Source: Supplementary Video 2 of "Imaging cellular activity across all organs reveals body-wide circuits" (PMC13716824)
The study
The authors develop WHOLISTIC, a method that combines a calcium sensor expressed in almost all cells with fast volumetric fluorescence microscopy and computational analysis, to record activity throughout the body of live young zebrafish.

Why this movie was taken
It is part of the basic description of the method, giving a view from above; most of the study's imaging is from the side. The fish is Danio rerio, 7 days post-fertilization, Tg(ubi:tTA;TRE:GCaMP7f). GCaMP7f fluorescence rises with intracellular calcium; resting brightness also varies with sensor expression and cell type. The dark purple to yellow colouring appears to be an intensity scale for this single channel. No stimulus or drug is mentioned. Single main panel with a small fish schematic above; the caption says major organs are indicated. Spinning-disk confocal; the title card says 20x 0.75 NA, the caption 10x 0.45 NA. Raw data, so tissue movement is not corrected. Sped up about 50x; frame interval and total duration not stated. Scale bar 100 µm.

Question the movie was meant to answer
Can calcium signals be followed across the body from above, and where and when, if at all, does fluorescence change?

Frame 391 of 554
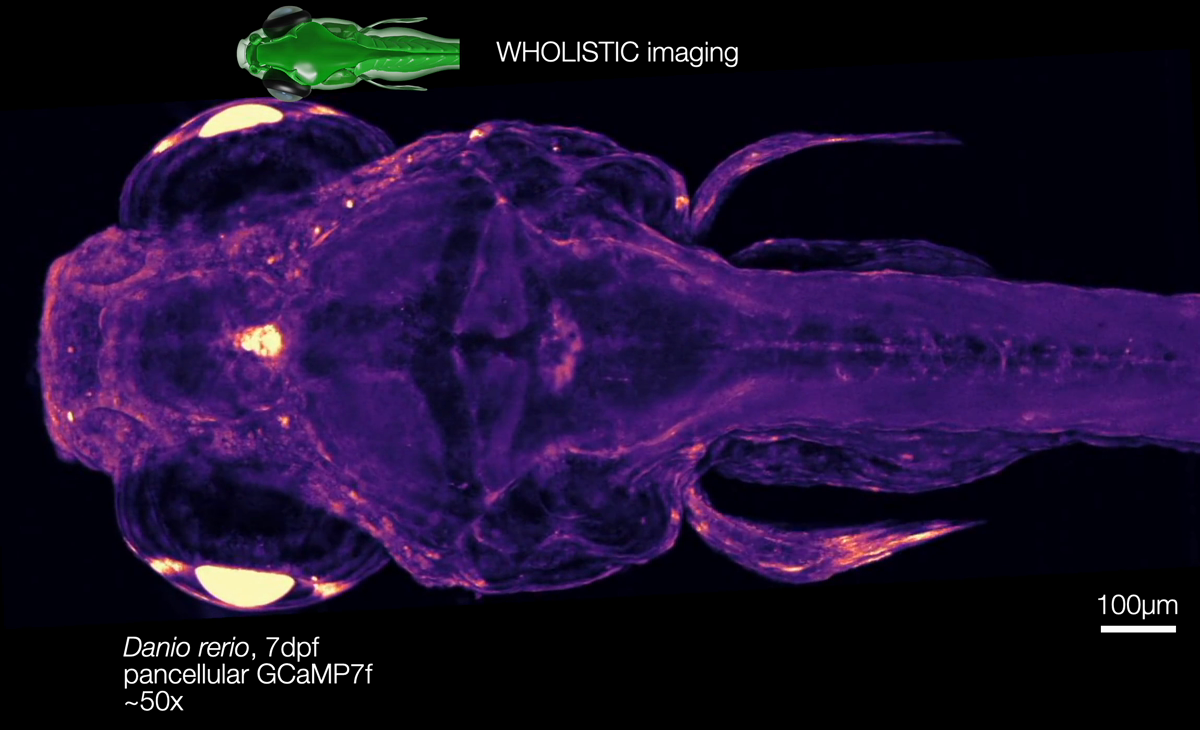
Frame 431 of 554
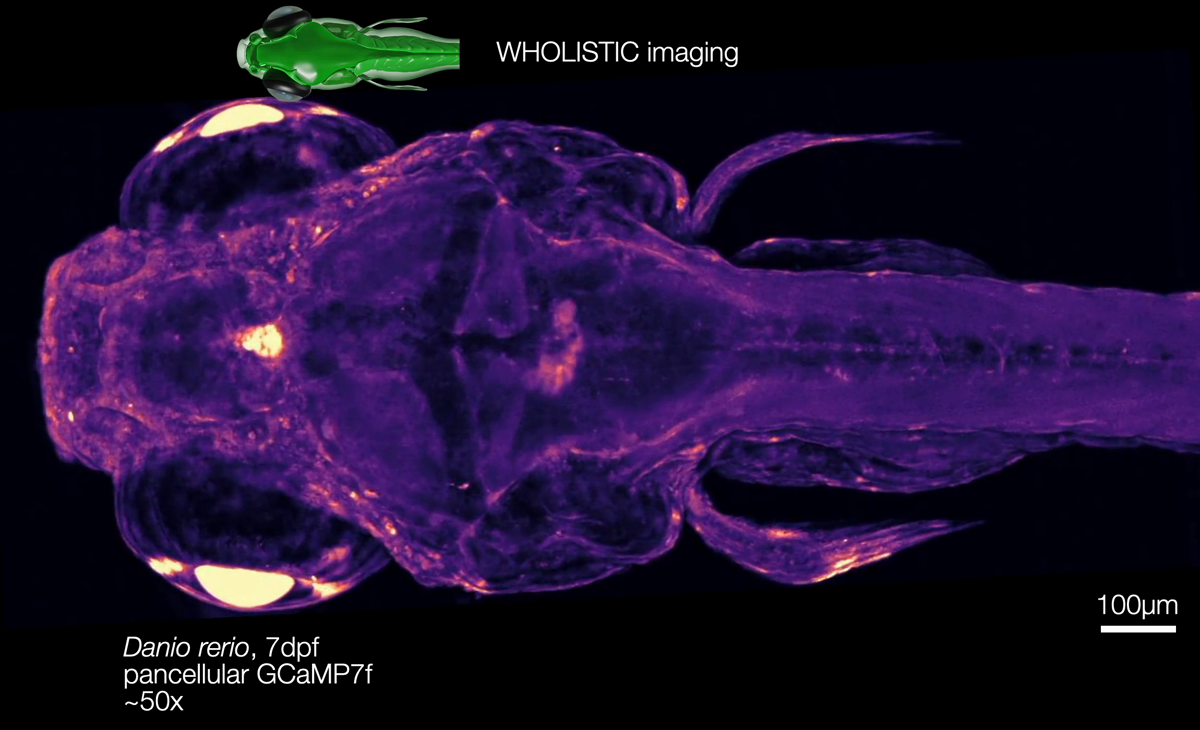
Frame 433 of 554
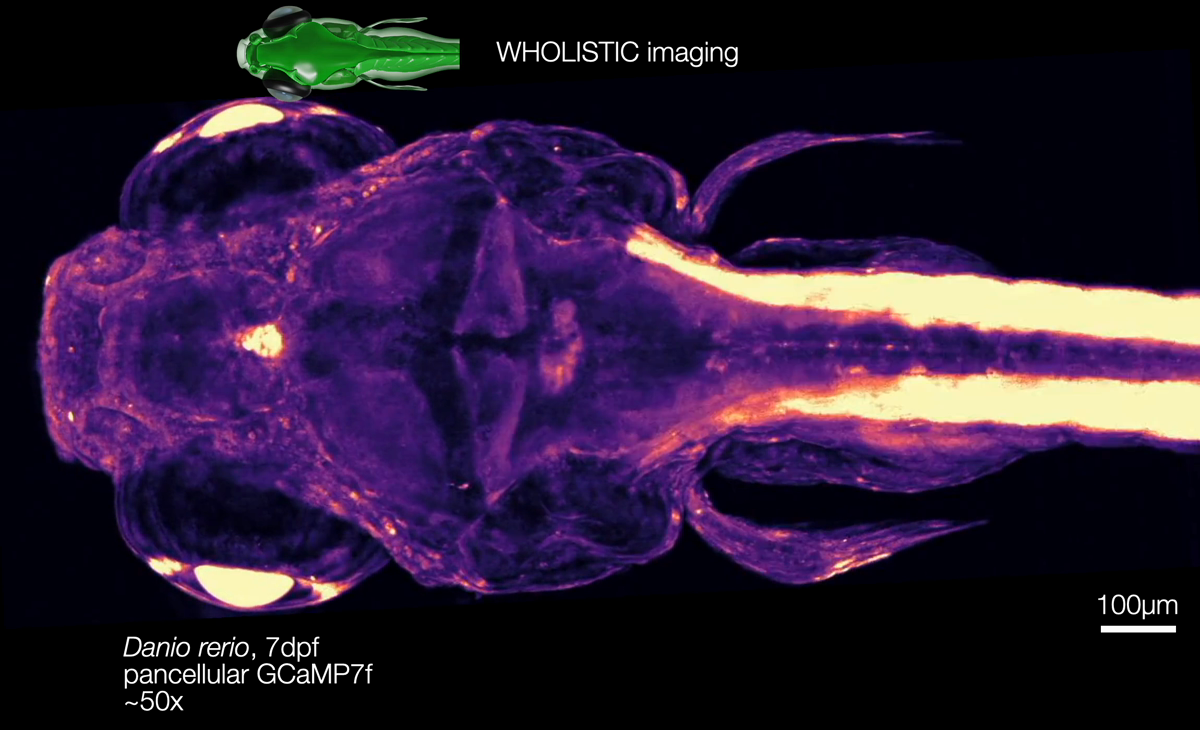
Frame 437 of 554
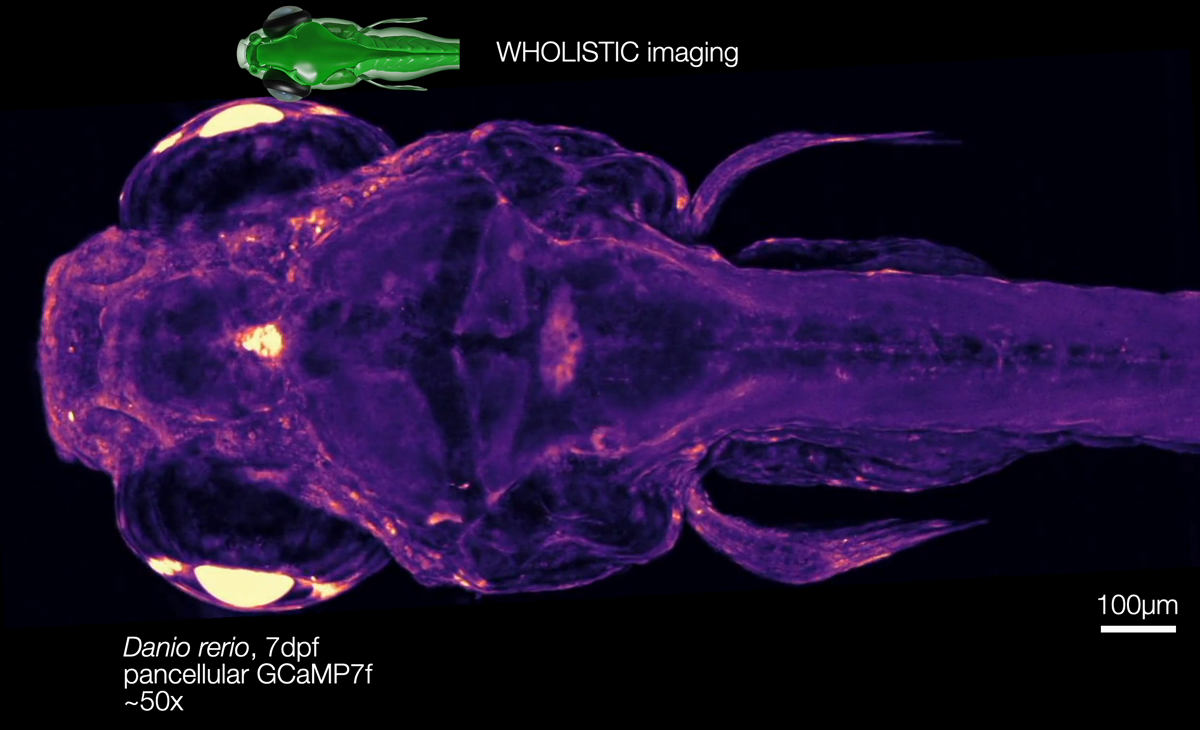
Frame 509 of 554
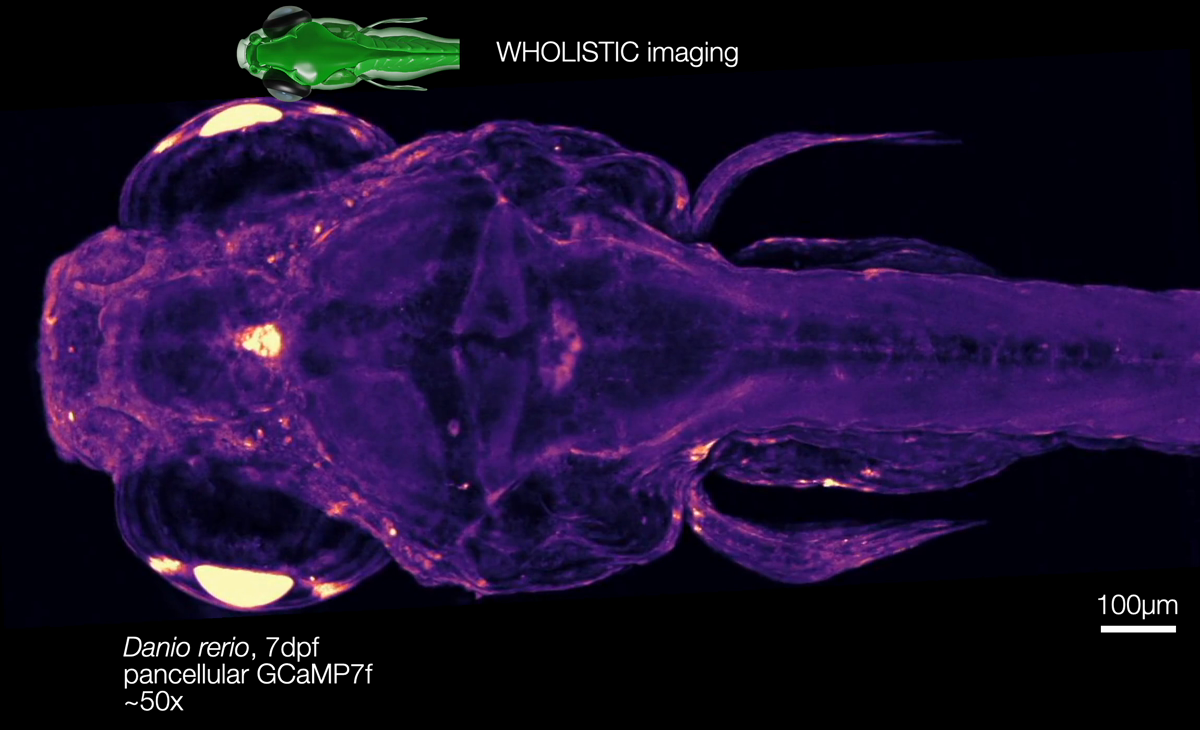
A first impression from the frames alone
Scattered surface cells flash in the same volume, without a visible wave, and later without hindbrain volleys. Seen: many separated rounded cells, up to about 30 µm, brighten together across the head and even over the eyes. They do so in the volumes of most hindbrain volleys, and again at 445, 472 and 496 without a clear volley. Patches are visible over the eye at 426 and 474. Single cells also flash alone, and no spread to neighbours is seen. Inference: cell-to-cell propagation would be expected to light adjacent cells, so near-synchrony in dispersed cells suggests a body-wide trigger such as strain, neural or adrenergic signalling, acting on a sensitive subset. The later bursts show that the volley is not required. A brief focus change could reveal superficial cells, although steady neighbours argue against it.

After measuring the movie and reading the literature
Scattered head cells flash around fish movements
In one young zebrafish, dozens of separate cells on the head, probably mostly skin, repeatedly light up with calcium within the same scan and fade over the next few, and these bursts tend to coincide with signs of movement, although which causes which was not tested.

Nine times in the unlabelled part of this one-fish movie, 32 to 67 separate spots brighten on the head in a single volume, against a median of 9. They are cell-sized, about 10-33 µm, lie on both sides and over both eyes, and fade over several volumes. Lateral shift is at most 0.4 pixel and few spots dim at onset. Axial shift was not measured, no red channel exists for this fish, and lens edges change in some bursts.

The first reader inferred that the later bursts need no hindbrain volley. The midline counts agree: 4, 3 and 0 spots at 445, 472 and 496, and only 2 at 363, against 10-20 in five other bursts. But these bursts are not free of motor signs. A trunk-muscle step or a pectoral-fin change is present in the first volume of 9 of 9 bursts and in 8 of 62 other volumes (thresholds set afterwards). A brief volley can also be missed at about 0.3 volumes per second.

The evidence against a simple movement response is substantial. Spot number does not follow muscle calcium in the same volume (correlation 0.13). The largest twitch, at 433, brings 15 spots, then 27; another, at 460, brings 12, then 14. At 406-409 spots rise before the trunk step at 412 (all). Muscle and fin measures may contain light from skin above them. So an association is likely, but order and cause are untested; strain, nerve and adrenergic triggers cannot be separated.

Nor can spread be excluded. Cells lighting one volume later sit closer to the burst's cells than other bursts' cells do in 5 of 9 bursts, but not in the other 4. Identity is inferred too: most spots are probably skin, but some may be eye or jaw muscle or forebrain neurons, and burst 496 is clearly left-right symmetric.

The source paper already reports motor-responsive skin epithelium, illustrated in the ventral fin, and shows a dorsal Danionella skin trace. I could not see Fig. 2g,h or Extended Data Fig. 7. Heated zebrafish show early responders dispersed over head integument, and mouse epidermis shows mostly isolated cell events. What remains is the head pattern itself, with partly recurring membership: pixels recur more than chance, while cell overlap exceeded chance in only 1 of 3 comparisons. None of the three other movies opened is a valid repeat. This is a confirmed pattern and a new instance of a known kind.

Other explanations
Rivals overlap, so figures do not sum to 1. 1) Focus or z shift, or eye rotation (about 10% for the bursts; more for some eye patches). Against: shift at most 0.4 px, few dimming spots at onset, multi-volume decay. For: lens-edge changes at 409, 412, 496, movement at bursts, no red reference; axial shift was not measured. 2) A large share of spots is extraocular, jaw or gill muscle or neurons (about 30%). For: f496 is left-right symmetric (mirror overlap 0.58, other-burst maximum 0.37); 339 and 412 exceed their maxima only by 0.01-0.02. Against: the other 6 of 9 do not exceed it. 3) Coordinated skin activity, arousal or adrenergic release not caused by movement (about 25%). For: no midline volley at 363, 409, 445, 472, 496 and spots preceding trunk muscle at 406-409. Against: a motor marker in 9 of 9 first volumes. 4) Under-sampled cell-to-cell spread (about 15%). For: late cells near early ones in 5 of 9. Against: first-volume onsets on both sides and over both eyes.

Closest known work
Nearest: PMC13716824 (source, passages opened): same motor-linked skin epithelium in the same line, shown for ventral fin; left as new here is only the dispersed head/eye-region burst pattern and its partial recurrence. PMC8197303 (passages opened): GCaMP6s zebrafish; heat triggers transients in integument of head, trunk and around the eyes, early responders 'extensively distributed', late ones more concentrated; differs in stimulus and lacks a motor link. PMC10140546 (passages opened): mouse basal epidermis, 65.88% isolated cells, 31.27% local clusters, 2.85% waves; differs in species, layer and lack of a motor link. PMC3629559 (not opened, search abstract only): wound-triggered epidermal wave through gap junctions.

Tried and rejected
Duplicate frames inflating event counts (only unique volumes used). Lateral drift (at most 0.4 px). One fixed responder set (32,033 px in one burst only). Fully independent membership, also rejected: pixels in 3 or more bursts exceed the null maximum, though cell-level overlap is weak (1 of 3). Symmetry as proof of muscle (clear at 496 only). Proportionality to muscle calcium (0.13, p=0.29). The first adjacency null used random points and exaggerated closeness; replaced by other-burst cells. Statement in my earlier draft that movement is 'followed by' skin flashes: withdrawn, because spots lead the trunk step at f406-412. Checks failed technically; the eye picture failed in a check and was redone in a check.

